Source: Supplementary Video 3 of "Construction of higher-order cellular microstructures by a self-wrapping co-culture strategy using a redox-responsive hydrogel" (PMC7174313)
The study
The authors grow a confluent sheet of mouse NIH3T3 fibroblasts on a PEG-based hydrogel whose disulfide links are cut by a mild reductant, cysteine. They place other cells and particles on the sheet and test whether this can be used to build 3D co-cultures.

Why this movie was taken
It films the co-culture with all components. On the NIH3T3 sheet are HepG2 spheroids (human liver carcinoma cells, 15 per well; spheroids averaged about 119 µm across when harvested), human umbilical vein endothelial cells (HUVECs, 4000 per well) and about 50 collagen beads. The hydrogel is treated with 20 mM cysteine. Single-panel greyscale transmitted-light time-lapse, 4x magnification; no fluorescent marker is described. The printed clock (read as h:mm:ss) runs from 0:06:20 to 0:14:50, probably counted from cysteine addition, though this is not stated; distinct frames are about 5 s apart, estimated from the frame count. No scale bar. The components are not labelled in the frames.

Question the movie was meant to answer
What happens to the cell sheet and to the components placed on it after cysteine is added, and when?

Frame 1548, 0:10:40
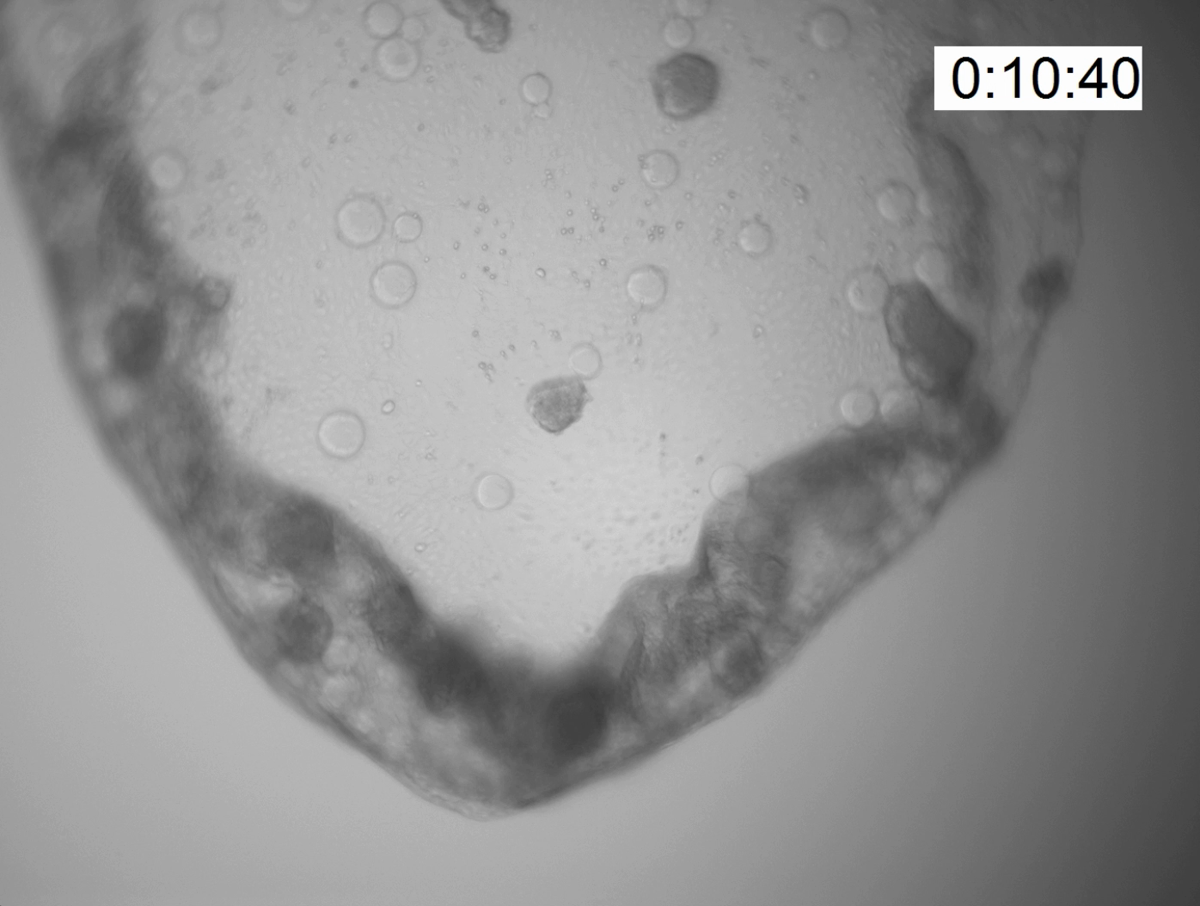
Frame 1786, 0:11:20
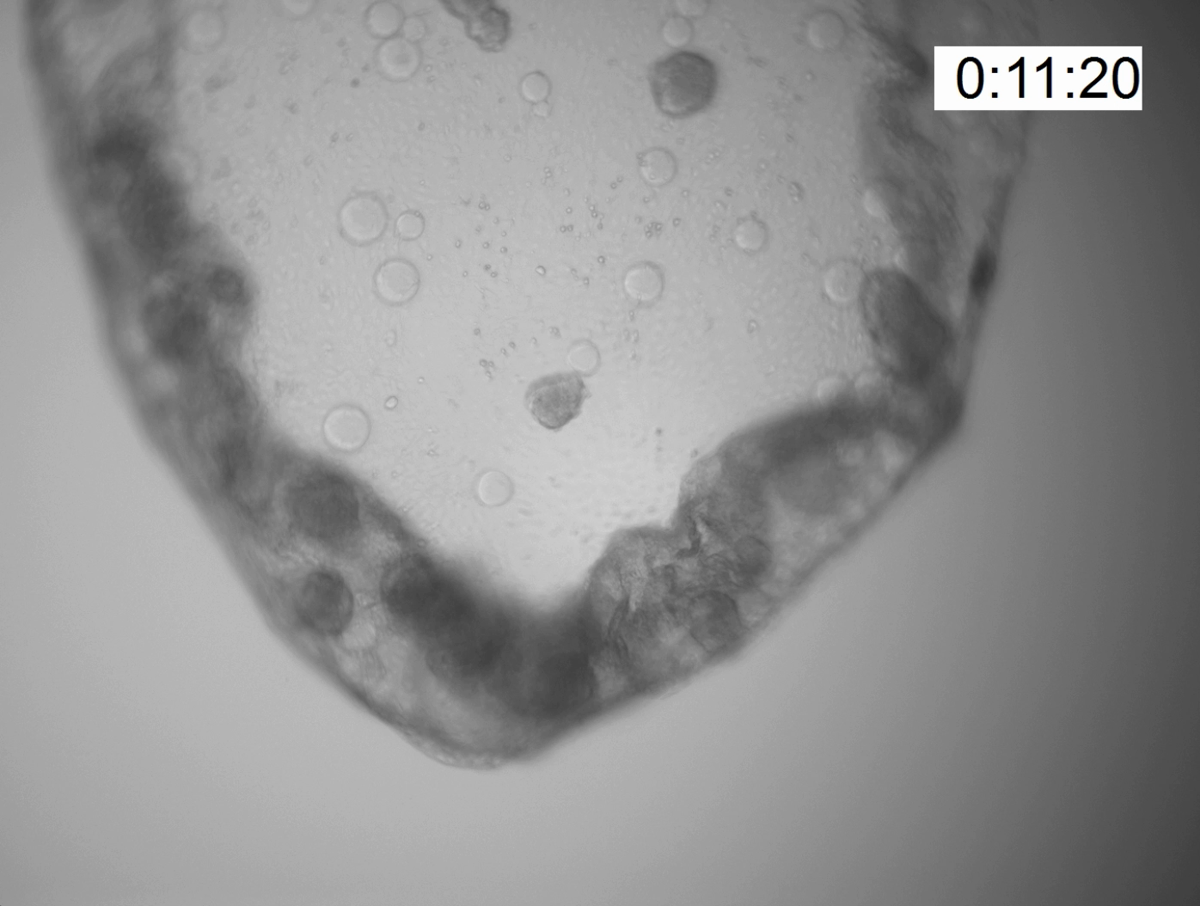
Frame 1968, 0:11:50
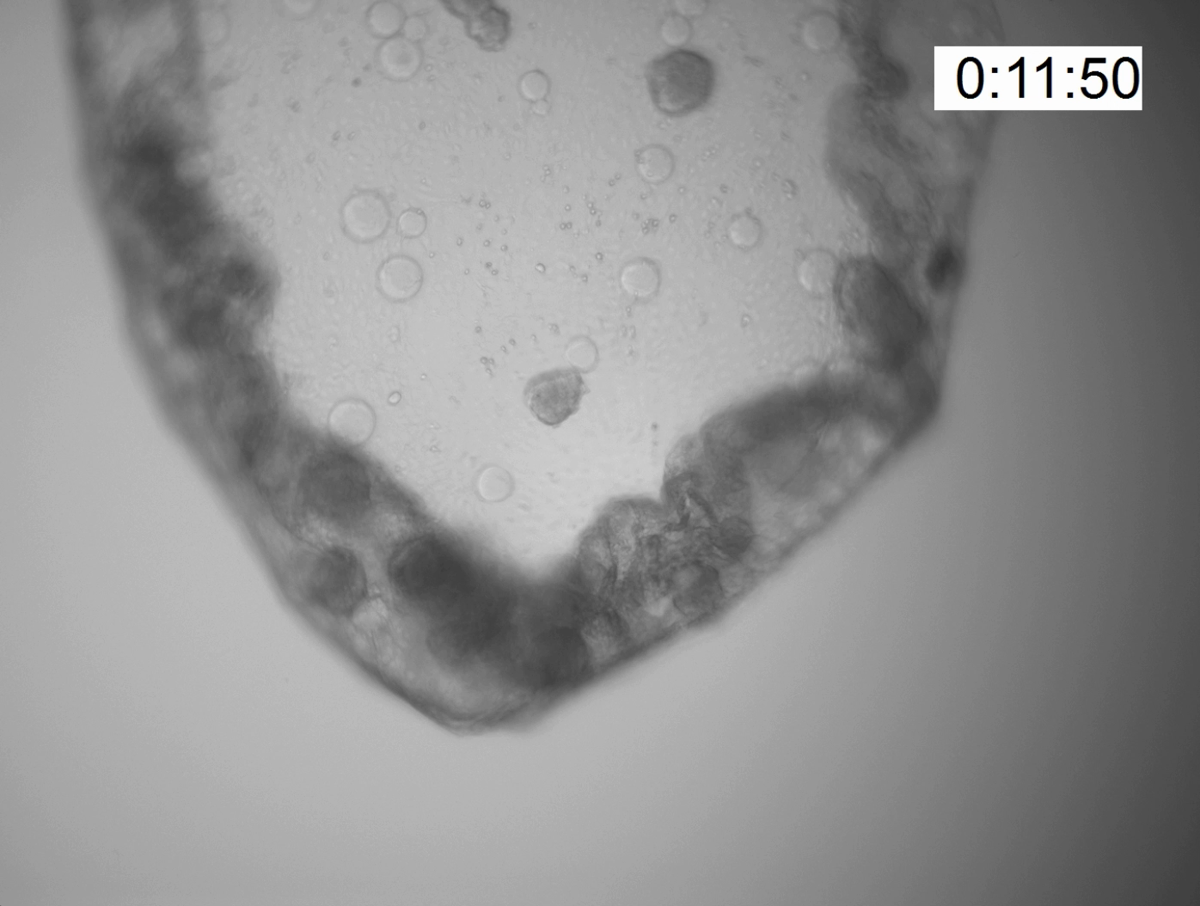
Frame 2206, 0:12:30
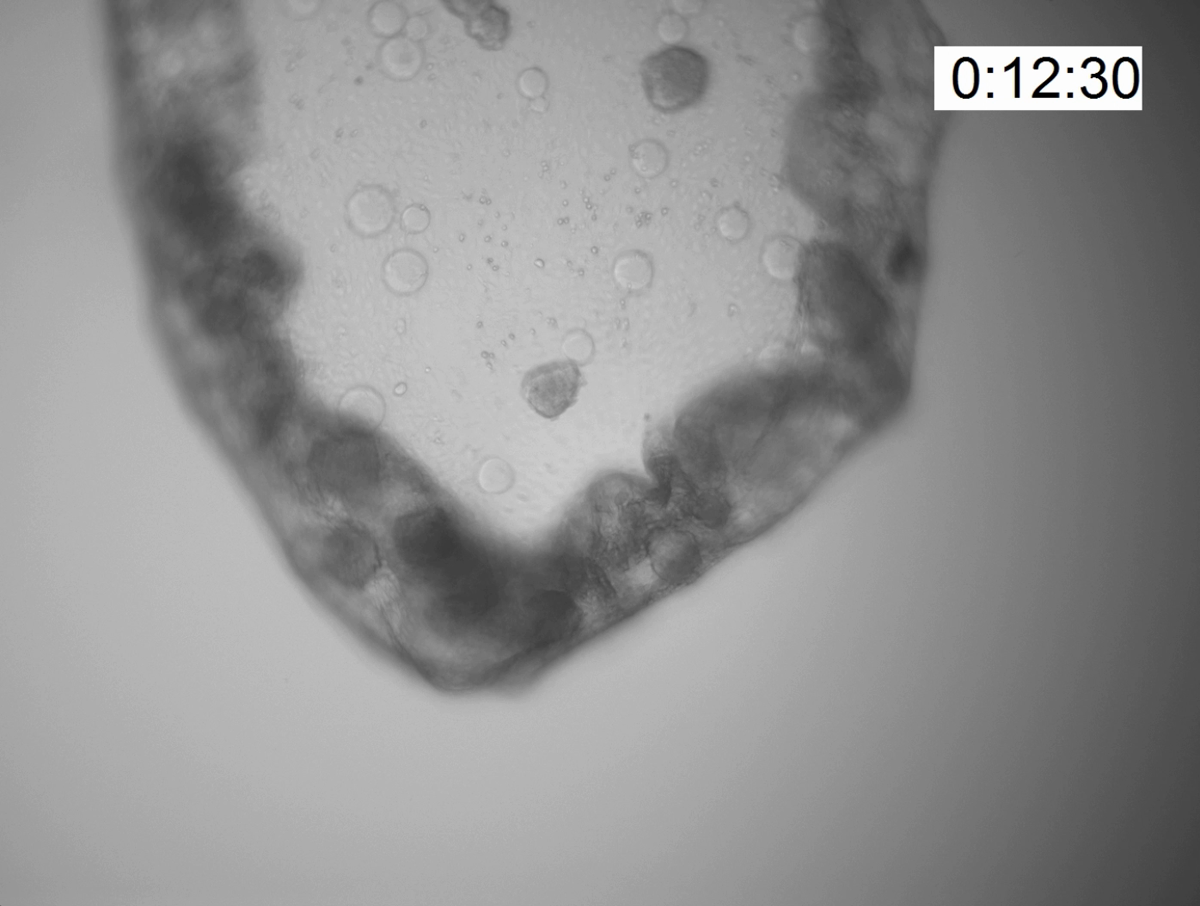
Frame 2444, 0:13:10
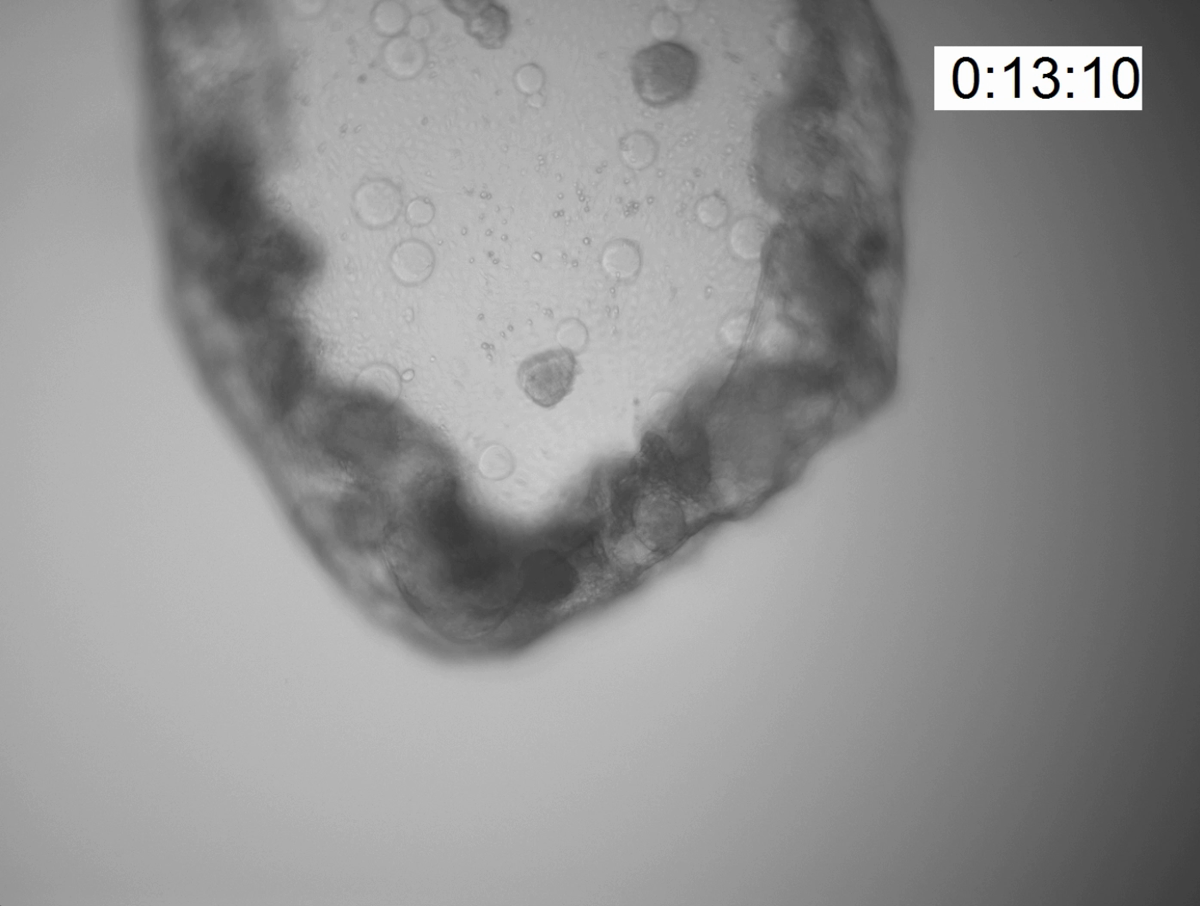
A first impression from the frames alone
The interior contracts fastest while rim retreat slows, so release has two stages. Frames: interior beads barely shift while the rim closes in steadily. After about 0:12:30 bead-to-bead distances shrink quickly, just as the rim's lowest point slows to about half its speed. If stored contractility alone set the pace, the free rim and interior should relax together and decay. Inference: gel anchorage under the interior falls below a threshold minutes after the edge has peeled, so local crosslink loss, not cell force, times the second stage. An alternative is that the peeling rim loads the interior until the remaining adhesions fail.

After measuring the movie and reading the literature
Sheet centre shrinks ever faster as rim slows
In one movie of a fibroblast sheet coming off a dissolving gel, the flat centre shrinks faster and faster while the rolled edge slows down; it is one continuous acceleration spreading inward from the edge, not a second stage that switches on, and a second movie repeats the inward order but not the slowing edge.

First, what counts against the finding. Its contrast, centre speeding up while the rim slows, is clear in one of three movies. Its switch at 12:30 is absent. Its cause, gel failure, cannot be tested here: that needs gel markers, dose series, a clamped rim or myosin inhibition.

A fibroblast sheet pulls on the gel beneath it; when cysteine dissolves the gel, the edge peels and rolls inward. In Video 3, beads and spheroids on the flat centre show area loss rising from 1.6 %/min at 10:00 to about 39 at 14:50. Meanwhile the rim's lowest point slows from 61 to 42 px/min across 12:30, and the outline's shrinkage rate falls from 26 to about 10 %/min. Beads keep their size, so this is not zoom. Images are 10 s apart, not 5.

The centre did not wait until 12:30: it had lost 13% of its area by then. Its rate grows smoothly; a break at 12:30 gives a slight slowing, not an onset. In stills, such growth looks like a late start.

Video 2, same dose, limits the claim. Its interior rate doubles from 37 to 81 %/min at 10:20-11:10 while the outline rate stays flat at 31-37; then both decay together. Its growth is not exponential, and it peaks over three minutes earlier than Video 3. Video 1, at 5 mM, gives only a weak hint.

What does repeat, in both sheets that could be mapped, is order: outer bands contract before inner ones. In Video 3 the 10% mark passes from 9:40-10:00 near the fold to 12:10-12:20 in the core; in Video 2 from 9:50 to 10:20. So the rim in Video 3 slows because edge material has largely spent its contraction, and probably because the rolled rim has thickened, while the core is still accelerating (inferred).

Both interiors also expand first, by 3.2% in Video 2 and 0.3% in the shorter early part of Video 3, which I read as swelling of a gel still carrying the sheet. The paper's degradation times bracket the acceleration. Progressive loss of support from the edge inward fits best, perhaps because gel is thinnest at the edge of a round-bottomed well (inferred). Loading by the peeling rim remains possible.

The paper mentions only that spaces between spheroids shrink; no figure plots it. Boundary-first contraction is known in actomyosin sheets and edge-first peeling in NIH3T3 sheets. This is a new measured case of a known kind.

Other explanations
1) A distinct second stage triggered at a gel threshold near 12:30 (first reader): about 6%. For: opposing trends in Video 3. Against: no onset break in Video 3 or Video 2; contraction already under way by 8:10-9:00.

2) The peeling rim loads the interior until adhesions fail: about 25% as main driver. For: strongest strain beside the fold, inward order in 2 of 2 movies, local stretch of 5-8% in some triangles before shrinking. Against: the Video 3 core (inside 180 px) reaches 10% loss nearly together, not as a travelling front.

3) The bulky rolled rim jams and slows by itself: about 50% as a contributor to rim slowing. For: late outer width at row 250 stalls at 757-773 px while the b1-b6 distance falls from 305 to 238 px. Does not explain core acceleration.

4) Well geometry: Fig. 1 draws a round-bottomed well with gel thickest at the centre. Thin edge gel dissolving first would give the same order, as would sliding down a slope. Untested; a possible cause of the best explanation rather than an opponent.

5) Tilt, cupping or zoom: about 4%. Constant bead size until the last minute. It may inflate strain beside the fold.

6) Rising myosin activity or a cysteine effect on cells: about 5%; no data here.

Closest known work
Nearest: PMC6018151 (opened, passages read). Contractile actomyosin sheets contract first at the boundary, contraction moves into the bulk, edge velocity rises, peaks and decays. Same: outside-in order, edge slowing while the bulk follows. Differs: cell-free, unanchored, poroelastic, no degrading support. Left as new: the measured interior time course of a living fibroblast sheet on a dissolving gel, from one sheet plus partial agreement in a second.

PMC13274700 (opened, passages read): NIH3T3 sheets peel from PDMS edge-first over 5-25 min and contract by 0.66-0.69 along each axis. Differs: end-state contraction in the passages read, no strain-rate course, no degrading gel.

PMC6398478 (abstract only): contractile stress drives detachment of monolayers from alginate tubes at constant rate.

PMC7174313 (source, opened): above.

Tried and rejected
Threshold at 12:30: no onset. General exponential law: rejected, Video 2 does not follow it. General claim that the rim slows while the core accelerates: rejected, Video 2 shows a flat rim and then joint decay. A core accelerating all at once: only in Video 3; Video 2 has a short 30 s gradient. Zoom: bead radii constant. The outline mask filled the frame before 10:00, so rim numbers start there. Tracks b9 (NCC 0.42), b12, b13 and b14 run into the fold and are left out of the central fit. Nodes on the printed clock were removed before checks. Strains above about 60 %/min beside the Video 3 fold are not trusted. Low-NCC texture points in Video 2 were replaced by spheroids only. Searches for edge-to-centre release from degrading gels gave no direct match.

